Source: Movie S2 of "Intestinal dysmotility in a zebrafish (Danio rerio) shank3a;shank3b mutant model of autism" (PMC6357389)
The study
The authors made zebrafish with C-terminal frameshift mutations in shank3a and shank3b, to model Phelan-McDermid syndrome, and compare digestive tract structure and function in mutant and wild-type larvae.

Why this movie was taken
It is the wild-type recording, paired with a separate movie of a shank3abΔC+/- larva. A live 7-day-old larva was fed 6 µm fluorescent beads in chicken egg yolk emulsion for 1.5 h, chosen for high fluorescent gut content and embedded in low-melt agarose. Single panel: the greyscale image shows the larva; green is taken to be the beads. The view covers the intestine starting at the intestinal bulb-upper intestine junction; no label marks which end is anterior. The caption gives one z-stack per minute, played at 5 frames per second; the methods say one image every 10 s for 6 h, so the real interval and the span covered are unsure. The movie was reoriented, reduced in size and sped up. No clock or scale bar is visible.

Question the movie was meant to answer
How do the gut wall and the swallowed beads behave over time in this part of a wild-type intestine, and do the beads change position, and if so in which direction?

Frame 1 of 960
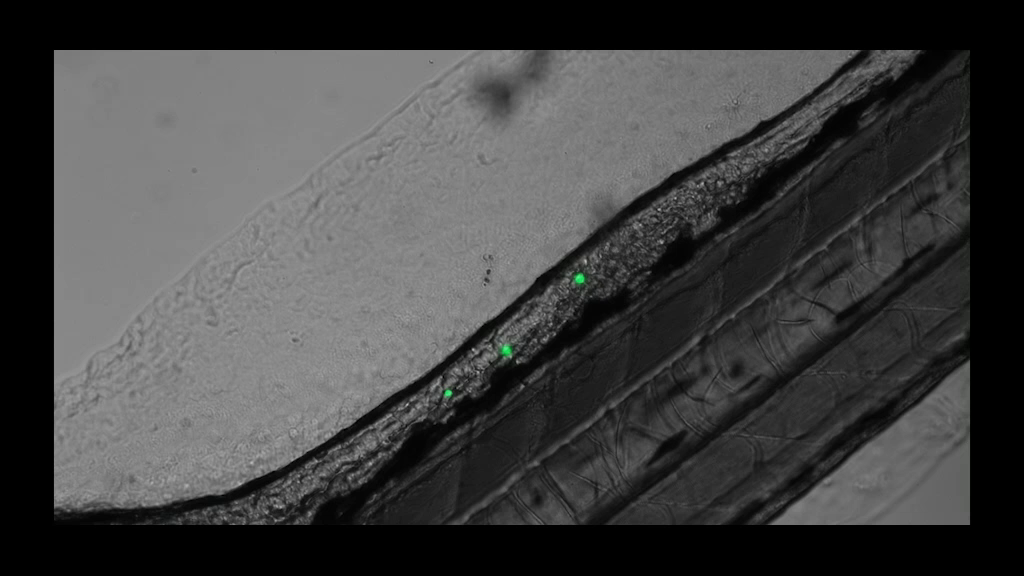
This is the intestine of a living wild-type larva, a tube of folded, absorptive epithelium wrapped in thin smooth muscle. In zebrafish of this age, enteric neurons and pacemaker-like interstitial cells are known to coordinate that muscle, and enteroendocrine cells release serotonin that can tune its activity. Waves of contraction mix food and carry it toward the vent, with backward waves also reported near the intestinal bulb. Shank3 scaffolds postsynaptic receptors, so its loss could plausibly disturb this control; this larva supplies the normal reference. The indigestible beads act as tracers of how the contents move.

The gut runs as a granular, folded band between the melanophore-lined ventral body wall, with the thin fin fold beyond it, and the dark melanophores beneath the trunk muscle and notochord. Three bead signals sit well apart within it, so swallowed material has already passed into this stretch, probably in the lumen, though a projected view cannot exclude beads held against folds. The ventral wall flares away from the trunk at one end, which is probably the bulb side, but this is a guess. No tight constriction is evident, and one frame cannot tell a resting gut from one between waves.

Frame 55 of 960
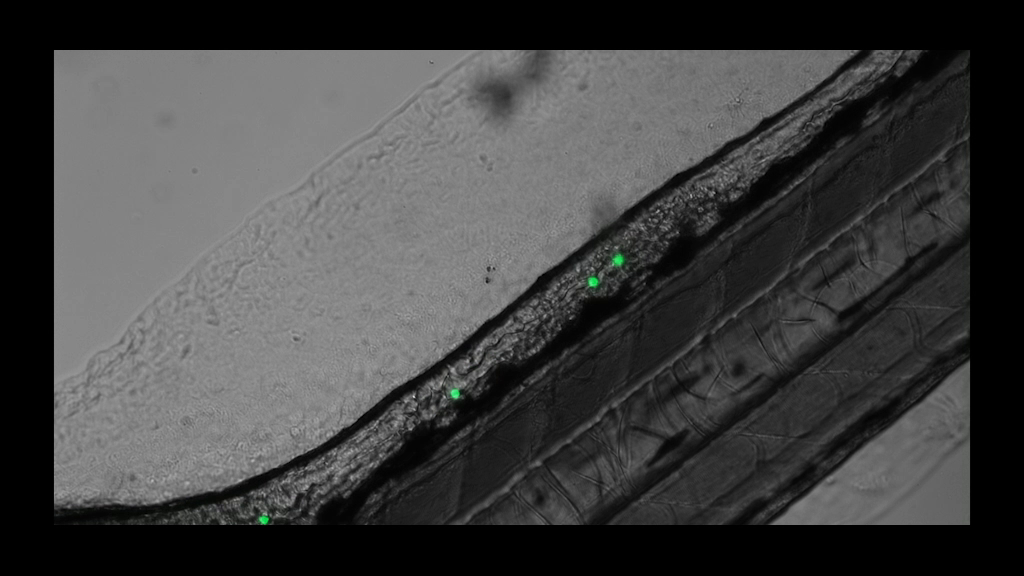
The intestine is mixing its contents while moving them unevenly along the tube, as expected of small contraction waves. At first the three beads shift together, toward the presumed bulb and back, and keep their spacing, so the wall and contents probably slide as a unit. They then uncouple: the leading bead draws ahead, and late in the interval the middle one appears to jump nearly up to it while the hindmost ends close to where it started. Such a selective jump suggests local lumen flow, perhaps past a fold that had held the bead, more than drift of the whole larva, whose notochord and trunk stay fixed.

The folded wall repeatedly changes outline, and a wavy seam, probably apposed folds, now shows where that bead had been. A fourth bead has entered from the flared end, and net bead movement is away from it. If that is the bulb side, this is slow vent-ward transport; bead identities across the jump are inferred.

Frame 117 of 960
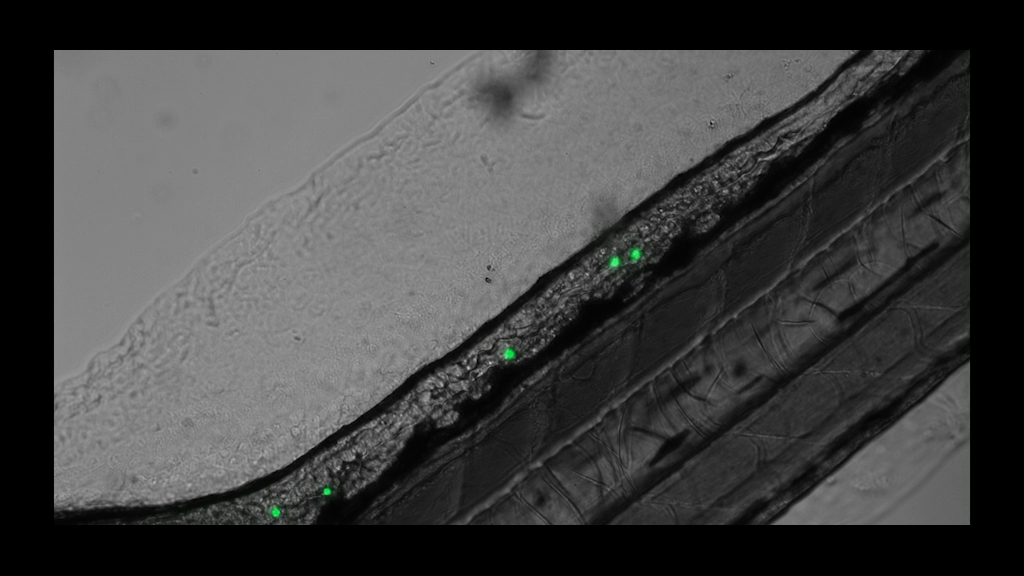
The intestine keeps carrying material away from the flared, presumed bulb end, but section by section rather than as a uniform stream. The two leading beads close up early, then hover at almost the same level for the rest of the interval, their spacing opening and closing. They may have swapped order when they nearly overlapped. The bead behind them barely moves at first, then advances faster and faster, narrowing the gap. The next advances, slips back, then advances again, and a fifth bead has appeared behind it.

Near the flare, the epithelial folds alternate between stretched, lengthwise lines and a crumpled pattern, so the wall there is repeatedly deforming, probably by small muscle contractions. Local push and return would explain both the backslip and the later advance. The stalled pair could sit where opposing flows balance, or be held by mucus or folds; the frames cannot separate these. No single constriction is seen sweeping the beads along, so this resembles mixing with a net drift, vent-ward if the flare is the bulb side.

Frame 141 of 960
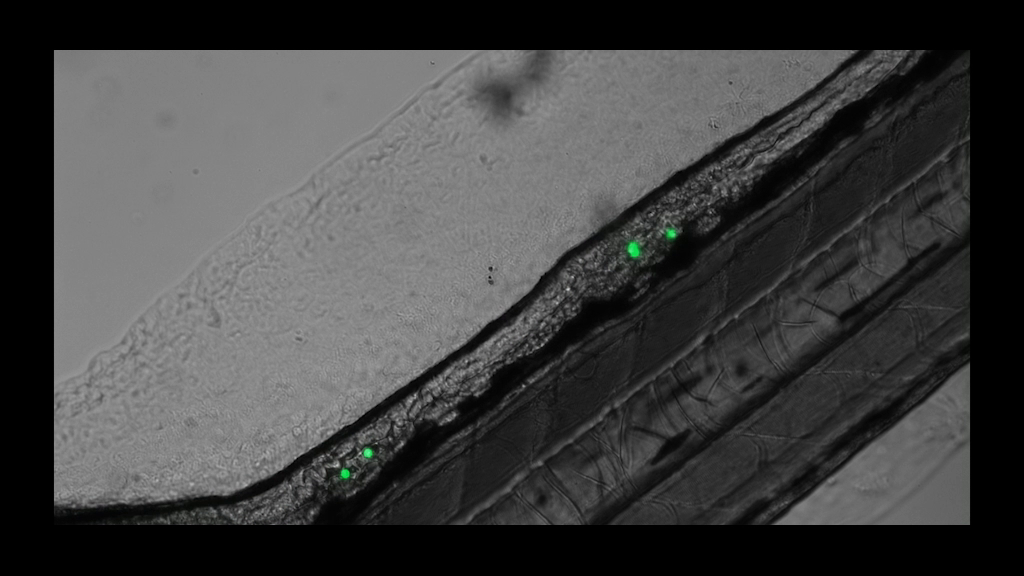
The intestine now gathers contents at the earlier holding site, then shifts them onward. The bead behind the stalled pair travels quickly up to them, slips back slightly, then closes in again. Because a third bead slows at the same level, the hold-up looks like a property of that stretch, such as opposing flows or a fold, rather than one bead sticking to mucus. By the end all three have moved farther from the flare, one leading and two overlapping, so they are not permanently trapped.

As they move, the gut behind them looks narrower, with lengthwise-stretched folds, while the section holding them bulges. A similar narrowing accompanies the newcomer's arrival, so circular muscle is probably contracting behind the contents, under enteric neural or pacemaker control that is not visible here. The two rear beads advance together without a visible backslip, and another is glimpsed briefly behind them. Local push and return thus still produces net transport, vent-ward if the flare is the bulb side.

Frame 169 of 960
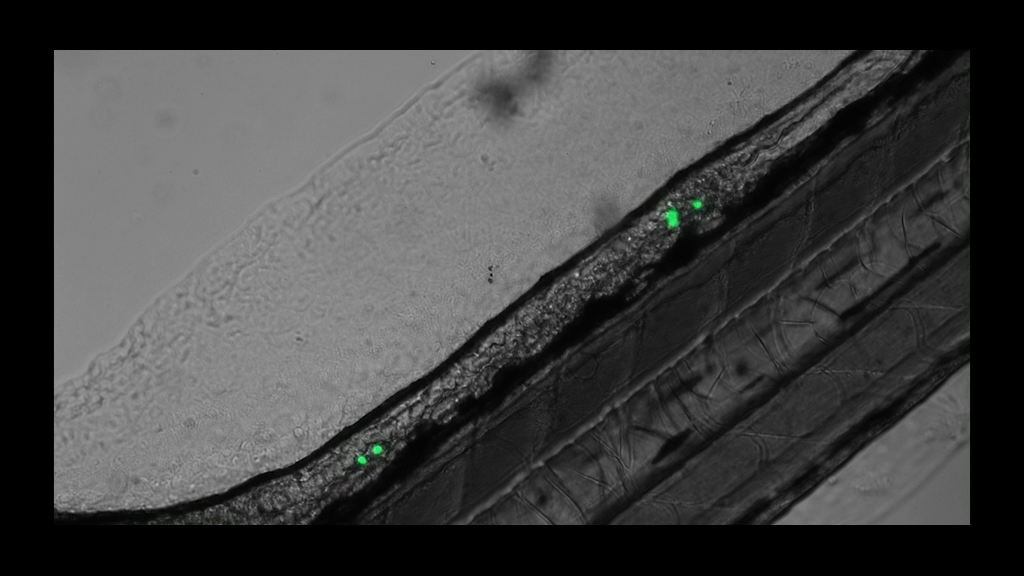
The intestine still moves its contents by push and return, and most of the net gain comes in one late step. The overlapping pair and the bead ahead of it first slip back toward the flare, hover, recover and dip slightly again. All three then advance quickly past their starting level, and the leader's gap narrows. The overlapping beads reorient but stay together throughout, so they probably share a clump of mucus or yolk.

During the first backslip, the narrow, lengthwise-folded stretch behind them appears to shift toward the flare, and the bulge around the beads subsides. Relaxation of the earlier contraction, or a small backward wave, could let contents return; coarse sampling cannot separate these. By the final advance, the gut behind them is wider and crumpled, with no clear constriction pushing them. The two beads nearer the flare only creep forward and close up, so this surge was local. Net transport remains away from the presumed bulb.

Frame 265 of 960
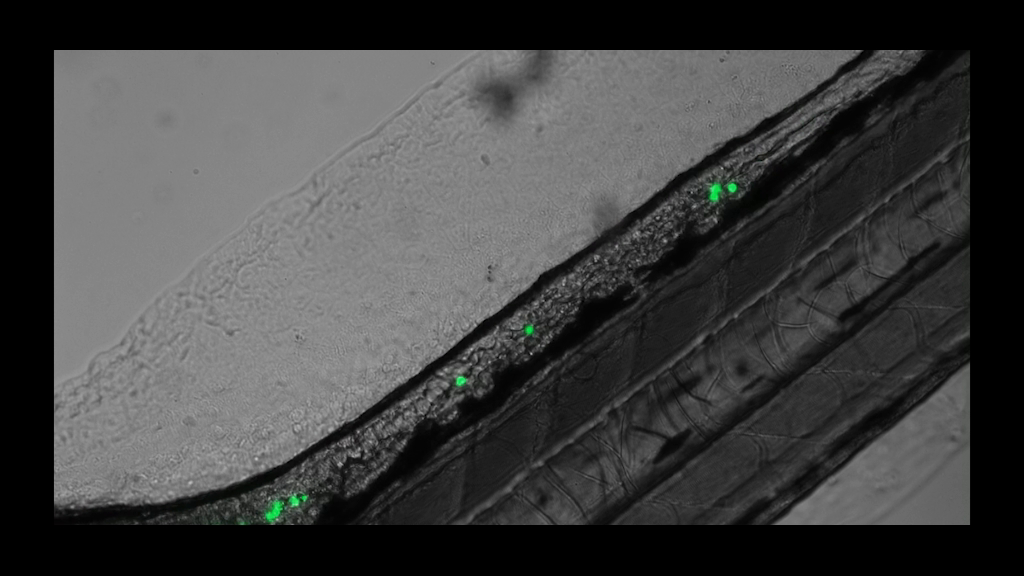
The intestine now moves its two loaded stretches out of step, so contents advance in one while falling back in the other. The leading three beads advance quickly, pause, advance again, then fall back toward the flare late in the interval, losing about half the gain. Meanwhile the two beads behind them advance steadily, spread apart, stall, slip slightly, and move forward again just as the leaders retreat. Whole-larva drift or one wave pushing everything cannot explain these opposing movements.

The leaders ride near the border between crumpled folds and a narrow, lengthwise-folded stretch ahead. That border moves away from the flare with them, then returns by the end. Probably a contraction or backward wave there pushes contents back, or wall and contents recoil together; the muscle itself is not resolved. The leaders touch midway and loosen again later, so they probably remain in one clump.

More beads enter from the flared end, shift back and forth, and finish as a larger group, so supply continues. Net transport is still away from the presumed bulb, greatest for the middle pair.

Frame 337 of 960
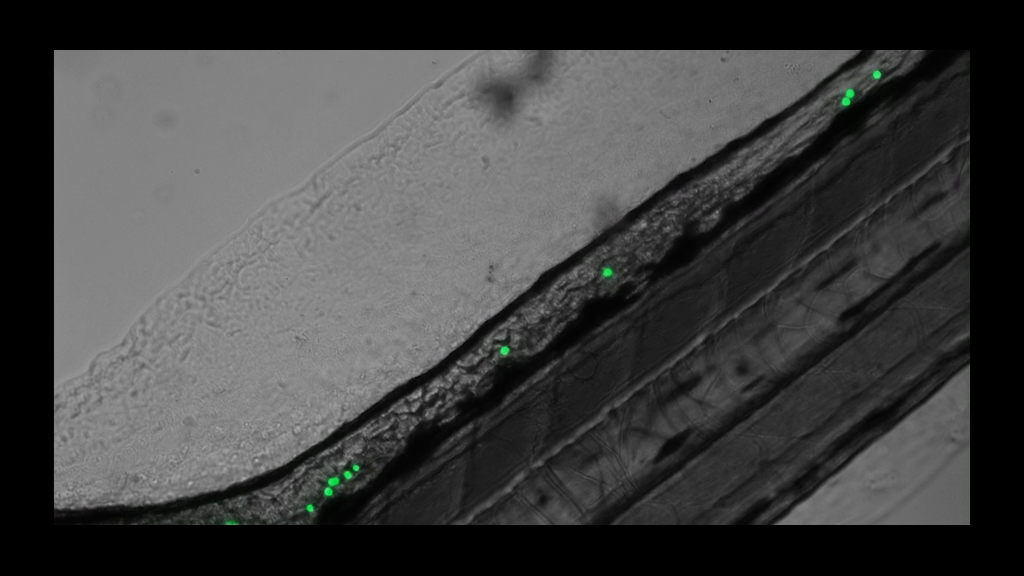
The intestine makes a stepwise forward push and then goes nearly quiet. The leading clump first jumps ahead alone, while the rear middle bead and the incoming group slip back and the front middle bead barely moves. The clump then edges back as everything behind it advances, and after that all the contents move on together. The far contents move first and those behind go the other way, so a single wave starting at the flare cannot explain this. Local contraction between the two groups, or relaxation ahead that accepted contents, probably began it; sampling is too coarse to decide.

Late in the push, the gut around the middle pair shows lengthwise folds as those beads draw apart, then refills into crumpled ones, consistent with circular muscle contracting and relaxing. Those folds then hold almost the same pattern while the middle beads stay put, so their transport depends on wall activity rather than steady passive flow. They keep their gain, unlike after earlier backslips.

The incoming group strings out and then only creeps. By the end, the leading clump has loosened lengthwise in a narrow, stretched section, perhaps as local activity restarts. Net transport remains away from the presumed bulb.

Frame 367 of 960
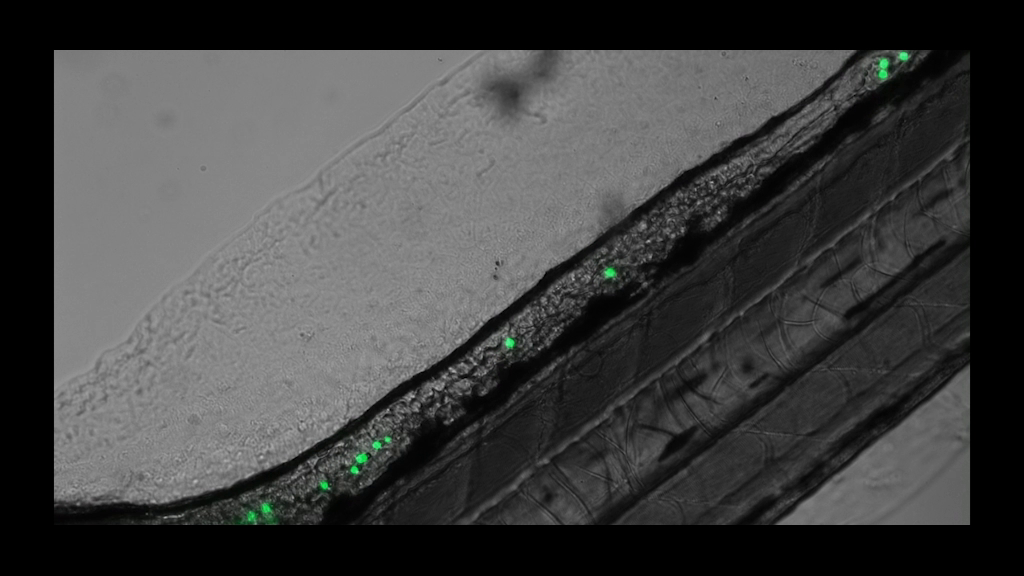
The intestine resumes rocking its contents, again out of step along its length. The leading clump jumps forward at once while both middle beads slip back, then the clump's front bead returns to its start and the rear pair keeps part of the gain, closing on it. All three then hover and jump forward together at the end, while the front middle bead moves little. The gut between them is narrow and lengthwise-folded, so circular muscle just behind the clump probably drives these jumps, although its contraction is not resolved.

Nearer the flare, the string of incoming beads dips slightly, surges forward, falls back almost completely, then advances in two steps to a net gain. It keeps its spacing, so its beads probably ride in shared food or mucus. The rear middle bead follows the same rhythm with smaller swings. A push that fades with distance fits local contractions near the flare, with contents and compliant folds ahead absorbing the movement.

The larva itself begins to slide away from the flare late in the interval, by about half a bead's width. That accounts for most of what the rear middle bead gains and leaves the front one slightly behind, but explains little of the gains by the string and the clump. More beads enter, and net transport of those two groups remains away from the presumed bulb.

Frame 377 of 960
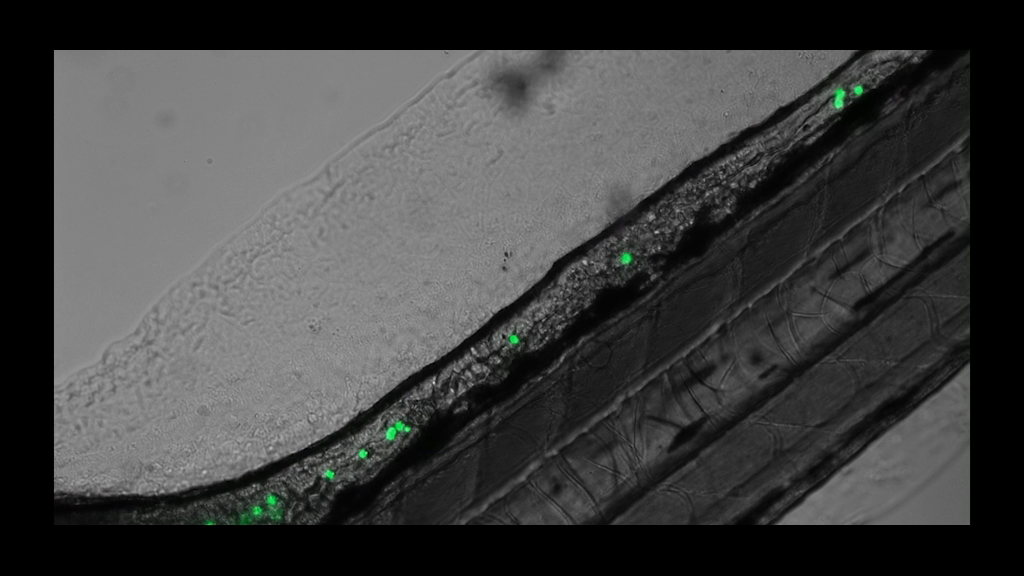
The intestine again drives its two ends out of step: the leading clump falls steadily back toward the flare while the incoming beads slip back, then surge forward. The clump keeps its arrangement, so it probably rides as one mass. Retreat of the whole clump through the still narrow, lengthwise-folded stretch fits a backward wave or recoil after the last push; no constriction is resolved. The larva itself slides the other way by about a bead's width, so drift cannot explain the retreat. It does supply about a third of the surge and most of the incoming front bead's small net gain.

The incoming string slips back with its spacing intact. During the surge its middle beads move furthest and close on its front, while the two rearmost fall behind, and more beads follow. The front therefore seems to meet resistance ahead, where the rear middle bead ends slightly nearer the flare relative to the body. That uneven movement weakens my earlier reading that food or mucus binds the string; its beads may simply have shared the same flow. Opposing pushes with compliant contents between them favour mixing, and the clearest true advance here belongs to the middle of the incoming string.

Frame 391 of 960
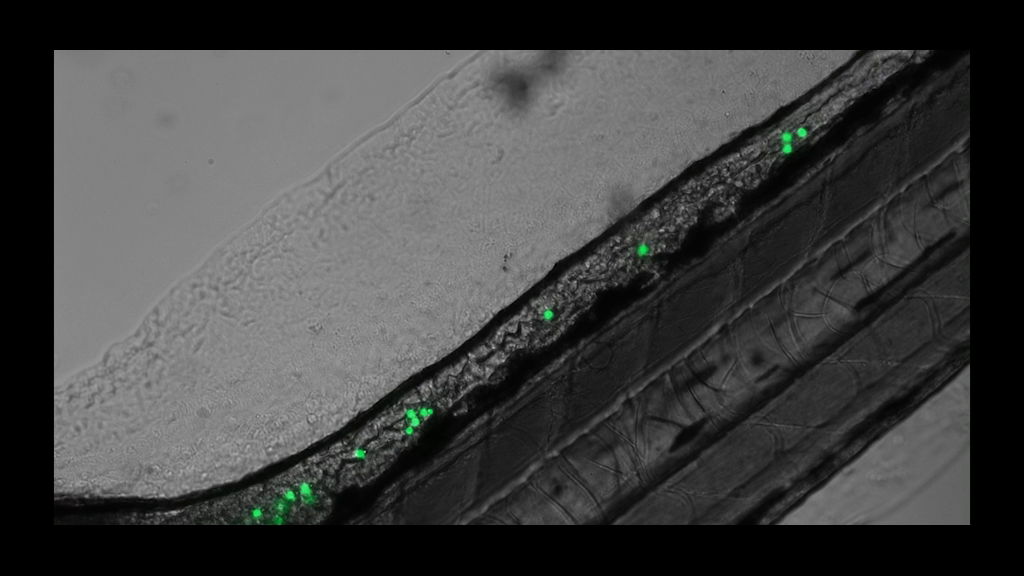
The intestine now brings its contents together from both ends. The leading clump jumps away from the flare, turns back, then retreats well past its starting level. The front middle bead stays put during the jump and creeps forward during the retreat, so the reversal is local, while trunk landmarks hold still. Folds between that bead and the clump look stretched lengthwise at the clump's farthest point and more crumpled after its return. Wall and contents therefore probably recoil together, perhaps with longitudinal muscle shortening, though a backward wave could do the same.

On the flare side, one quick push carries the rear middle bead and the incoming group forward together, by similar amounts. Both then nearly stall, the middle bead having closed on its neighbour, while a follower joins the group and leaves it compact and spread across the gut. Zigzag seams, probably apposed folds, sharpen between this group and the rear middle bead, and may slow passage. Such crowding fits continued pressure against resistance and favours mixing. Net transport is away from the flare for all but the leading clump.

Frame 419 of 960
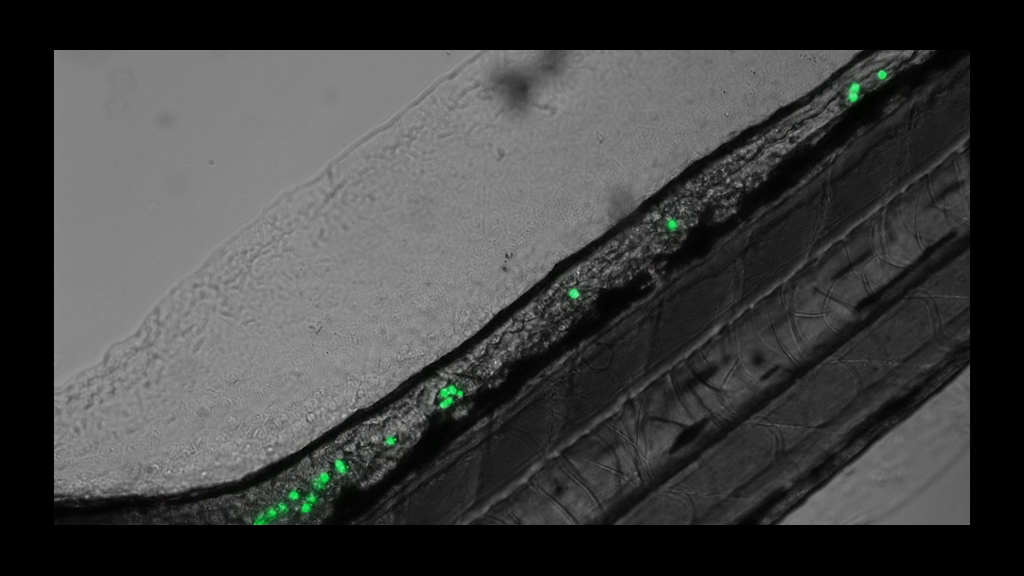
The intestine rocks its far contents while the rest sits nearly still, then pushes every tracked bead onward. The leading clump jumps away from the flare, falls back, then advances twice to a large net gain. The front middle bead follows with much smaller swings, so the two are now partly coupled, while the rear middle bead and compact group stay put. Pressure there is therefore local, probably from small contractions or wall recoil.

In the last step all the beads advance, most strongly the leading clump and the compact group, while the trunk stays fixed. The zigzag folds ahead of the group persist through the quiet phase and appear flattened and stretched lengthwise once it has moved. That fits the folds having slowed passage, but the push could equally have unfolded them; no constriction is resolved. The group gathers into a rounder cluster and a denser trail of beads enters behind it, so supply and net transport away from the presumed bulb continue.

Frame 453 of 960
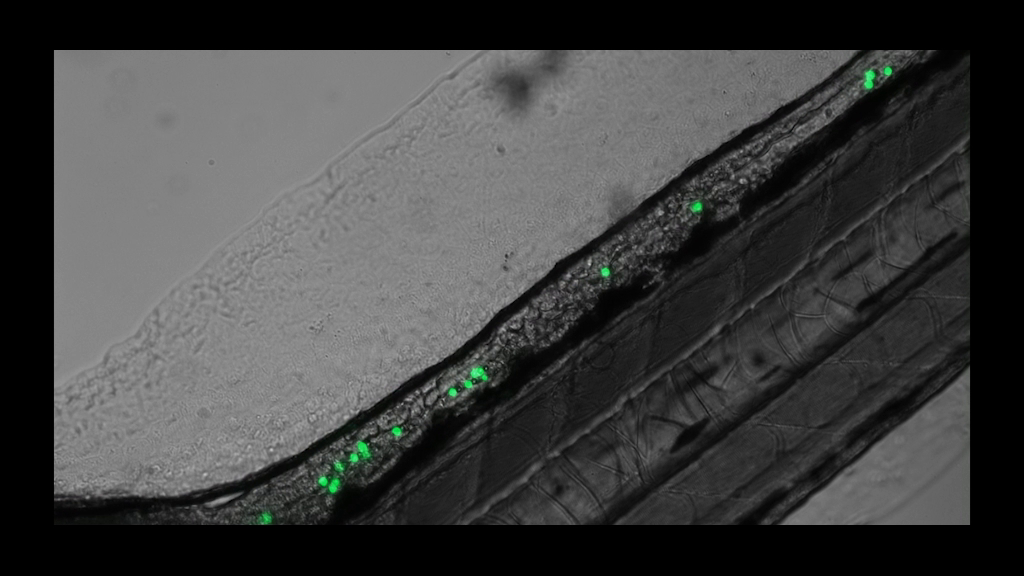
The intestine repeats its rocking of the far contents, then pushes from the middle to the flare and splits the trailing beads there. The leading clump advances, falls far back, recovers and ends slightly ahead. The two middle beads copy this weakly, while the compact group stays put, so the rocking force again fades toward the flare. Next, the middle beads, compact group and front of the trail advance together while the leading clump hardly moves.

The crowded trail then parts: its front beads gain a little more and bunch up, while its rearmost beads stop following and a gap opens between them. In the last step the front of the trail merely holds, and nearly all of that rear cluster drops out of view at the flared end. At the same moment a bright slit opens between the gut and ventral body wall near the flare. The gut has probably narrowed there and pulled away, so circular muscle contraction could be sending contents both ways, although the constriction itself is unresolved. The compact group strings out lengthwise as it moves, so its beads were not firmly bound in one clump. Transport remains net away from the presumed bulb, except for those rearmost beads.

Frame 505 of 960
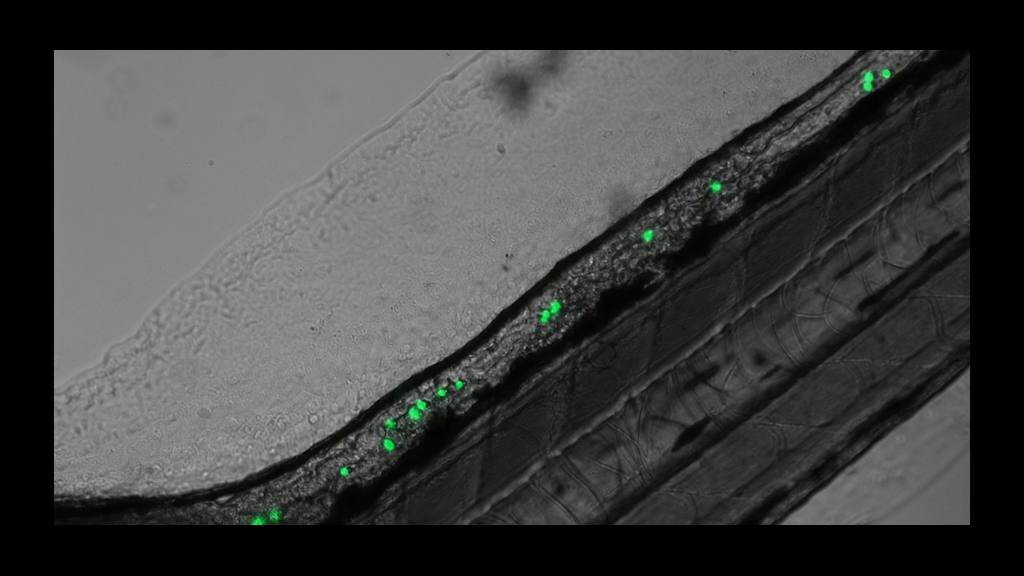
The intestine splits the compact group by squeezing between its beads. The string first stretches: its front beads edge forward and its rearmost slips back as the ventral body wall dips inward around it. The front three or so beads then jump ahead and bunch, leaving that rear bead behind, with the gut between them narrow and lengthwise-folded. Pushing contents both ways from one narrowing is what local circular muscle contraction should do, making this stronger evidence than the earlier stretched folds. The stretch then refills with crumpled folds and narrows again as the front beads make a second advance.

Between these pushes all the contents slip back, least in the middle and most toward both ends, so separate wall activity or recoil there is likely. The leading clump rocks twice for no net gain, while both middle beads advance, the rear one more. Near the flare the slit largely closes, probably as the gut relaxes and refills, and the trail closes on the stranded bead. Net transport persists away from the presumed bulb, alongside mixing.

